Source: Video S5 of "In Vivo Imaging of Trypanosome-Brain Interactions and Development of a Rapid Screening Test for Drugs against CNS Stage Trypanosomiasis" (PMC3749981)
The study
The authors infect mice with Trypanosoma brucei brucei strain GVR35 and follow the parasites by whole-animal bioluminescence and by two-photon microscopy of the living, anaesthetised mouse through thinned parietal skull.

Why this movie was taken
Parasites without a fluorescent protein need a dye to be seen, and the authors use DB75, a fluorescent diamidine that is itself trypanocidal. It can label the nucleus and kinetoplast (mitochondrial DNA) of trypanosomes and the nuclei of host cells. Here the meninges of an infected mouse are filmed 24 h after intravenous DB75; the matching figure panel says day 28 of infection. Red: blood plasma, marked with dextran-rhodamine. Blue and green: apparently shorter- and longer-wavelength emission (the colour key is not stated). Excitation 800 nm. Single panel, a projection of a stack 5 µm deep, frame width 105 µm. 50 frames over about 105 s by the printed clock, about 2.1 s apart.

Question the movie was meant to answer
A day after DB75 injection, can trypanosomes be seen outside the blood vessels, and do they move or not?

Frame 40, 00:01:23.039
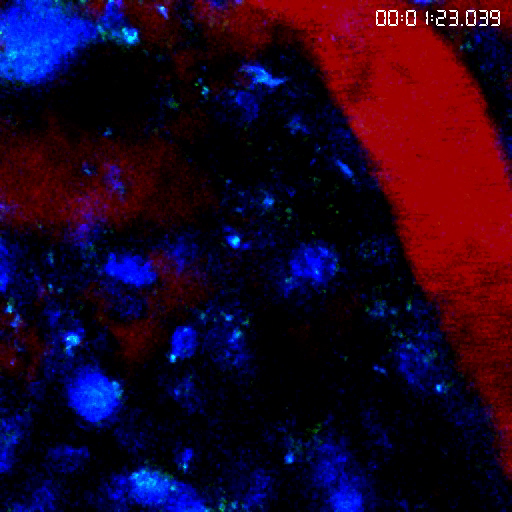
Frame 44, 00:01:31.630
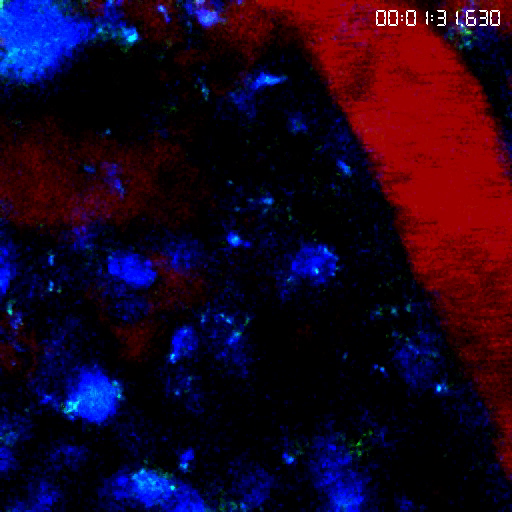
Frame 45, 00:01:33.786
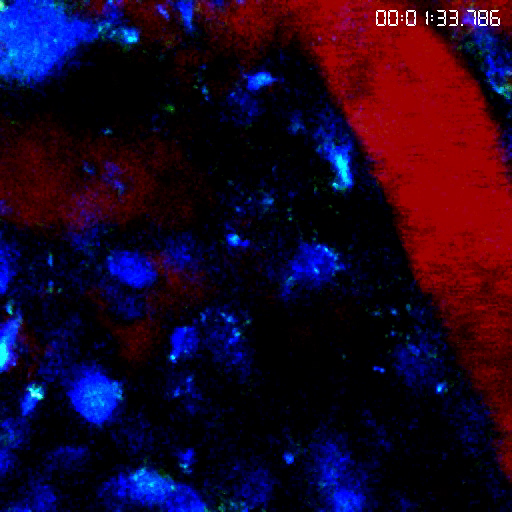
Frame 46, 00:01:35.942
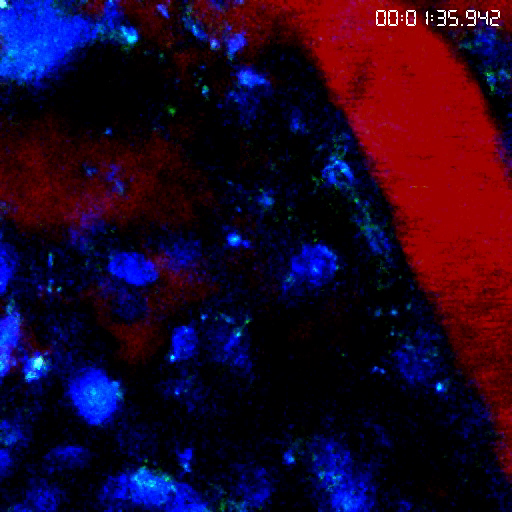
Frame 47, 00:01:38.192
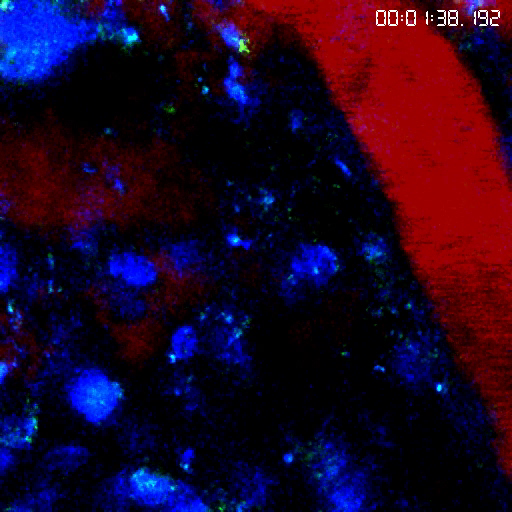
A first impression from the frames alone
Likely trypanosome runs onto a host cell, stays on it for several seconds and then leaves. A bright body is near the nucleus at 83.0 s and overlaps it at 85.3 s. It protrudes from the far edge as a blunt arm at 89.5 s, sits at the border at 91.6 s, and is a separate tapered body about 8 µm away at 93.8 s. It advances at 1-2 µm/s while in contact, against about 4-5 µm/s before and after, and the nucleus regains its outline. T. brucei is known as extracellular, so sliding over or under the cell is most likely. Brief adhesion, squeezing between cell and matrix, or a cell-hugging swimming mode are inferences. The projection cannot exclude a detour in depth that only looks slow.

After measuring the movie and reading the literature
Parasite lingers over a host cell nucleus
A likely sleeping-sickness parasite overlaps one host cell's nucleus for about six to ten seconds and then moves off; at least one parasite in the same movie moves as slowly away from any nucleus, so the movie does not show that the cell held it.

What cannot be tested comes first. The host membrane is unlabelled, depth is lost in projection and frames are 2.1 s apart, so nothing here shows why the parasite stayed.

What is seen is one event at one nucleus. A bright, flexible body, very probably a labelled trypanosome, overlaps a host nucleus in four successive frames and is clear of it in the next. It is not drift, noise or a repeated frame. The overlap lasts 6.4 to 10.7 s. The nuclear outline bulges only where the body lies and returns at once. That fits a parasite passing over, under or beside the cell. Nothing points to entry.

The first reader's contrast, slow in contact and fast before and after, is too simple. The steps are 4.9, 0.9, 5.2, 1.2, 1.2, 0.5 and 3.3 µm/s, with one slow step before contact. Another body, clearly in free tissue, makes equally short paths 9-12 µm from any nucleus.

Video S3, filmed ten times faster, shows how sampling matters. One parasite wriggles at a median of 4.9 µm/s yet never strays more than 3 µm in 5.5 s; seen at this movie's interval it would seem to crawl at about 1 µm/s. It lies 3.4-7.9 µm from nuclear edges, so it cannot compare near with far. Two S3 spot tracks 18-20 µm away also stay local, for shorter times.

One count goes against me. Among mobile tracks, three-step windows wholly within 2 µm of nuclei were slow in 6 of 7, from 4 of 4 tracks. Windows at least 4 µm away were slow in 31 of 60, but from 2 of 6 tracks, or 3 of 13 from 1 of 5 without one doubtful long track. Bodies also recur at the edge of a large blue mass. The sample is tiny and bright host objects mask part of a body, which shortens its path. Real hindrance near cells therefore stays open, at about 27%. Gathering near nuclei could not be tested in S4, because treated S6 gave the same edge signal.

The source paper uses the movie only to show that parasites still move at 24 h; figures 5 and S6 plot no contact. The nearest paper, from the same group, reports local confinement with jumps in the dura, and T-cell contacts of only a fraction of a second. Only this single overlap is left as new.

I conclude that the overlap is real and that ordinary local motion past the cell is the likeliest cause, at about 60%. Adhesion is not shown.

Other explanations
1. Real brief hindrance or contact with the cell or matrix, without specific adhesion (about 27%). For: three consecutive slow steps during overlap; slow windows in 4 of 4 near-nucleus tracks against 1-2 of 5-6 away; backward swimming known in collagen and narrow gaps (PMC3499580). Against: one clear body equally slow in free tissue; near-nucleus tracks biased by masking; membrane unlabelled.
2. Specific adhesion or anchoring to a host cell (about 6%). For: posterior anchoring for seconds in a fish trypanosome (PMC6759355). Against: no end of the body stays fixed in frames 41-44; different species; the same authors saw no T-cell contact over a fraction of a second and no slowing or arrest on vascular endothelium.
3. Two bodies, one arriving and one leaving (about 6%). For: 2.1 s gaps, second body at the left edge in frame 45. Against: bright body in 4 of 4 frames 41-44.
4. Entry into the cell, or a moving part of the host cell (about 1%). Against: free before and after, nucleus unchanged, T. brucei known as extracellular.
5. Drift, repeated frame or noise: excluded.

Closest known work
Nearest: PMC4400075 (opened), same laboratory and same kind of preparation: dural trypanosomes mainly confined within localities under 30 µm, occasional abrupt displacements, mean maximum excursion in 12 s falling from 29.2 to 10.8 µm between 11-14 and 36-39 days; T-cell contacts never more than a fraction of a second. Same: local dwelling with jumps in the dura. Left as new: only one instance of a seconds-long overlap with a host nucleus of unknown cell type, not described in the passages read.
PMC5595162 (opened): trypanosomes squeeze among collagen fibres, moving within volumes about 50 µm across.
PMC3358310 (opened): run-and-tumble in culture, most probable speeds 2.7-3.8 µm/s tumbling, 6.4-7.1 µm/s running; not in tissue.
PMC3499580 (opened): beat reversal and backward swimming in narrow pillar arrays and collagen; not in live tissue.
PMC6759355 (opened): T. carassii in zebrafish anchors by its posterior end for seconds and also crawls along vein walls; different species and host.
PMC10651106 (opened): T. brucei in lymph nodes averages about 24.8 µm/s; no match to this dwell in the passages read.
PMC3432051 (abstract only): intravital imaging of parenchymal invasion.

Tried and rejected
Occupancy of moving signal against distance from nuclei, S4 with treated S6 as control: S4 rises near nuclei (0.058 at 0-2 µm, 0.011 at 15-40 µm), but S6, where the paper says no trypanosomes are detected, rises proportionally more (0.030 against 0.0018). Dominated by flicker at nuclear edges, so dropped; it neither supports nor refutes gathering near nuclei. S3 shows no nuclear excess (0.0047 at 0-2 µm, 0.0053 at 15-40 µm).
Brightest-spot tracking of the other S3 bodies jumped between parasites and was not used; linked spots replaced it.
My earlier argument from all off-nucleus steps (62% under 1.5 µm/s, n=115) is withdrawn: these include static puncta, and 49 of the steps come from a single 50-frame track. Restricted to mobile tracks, the comparison leans the other way.
Blue saturates in 47% of nuclear pixels, so brightness was judged in green.

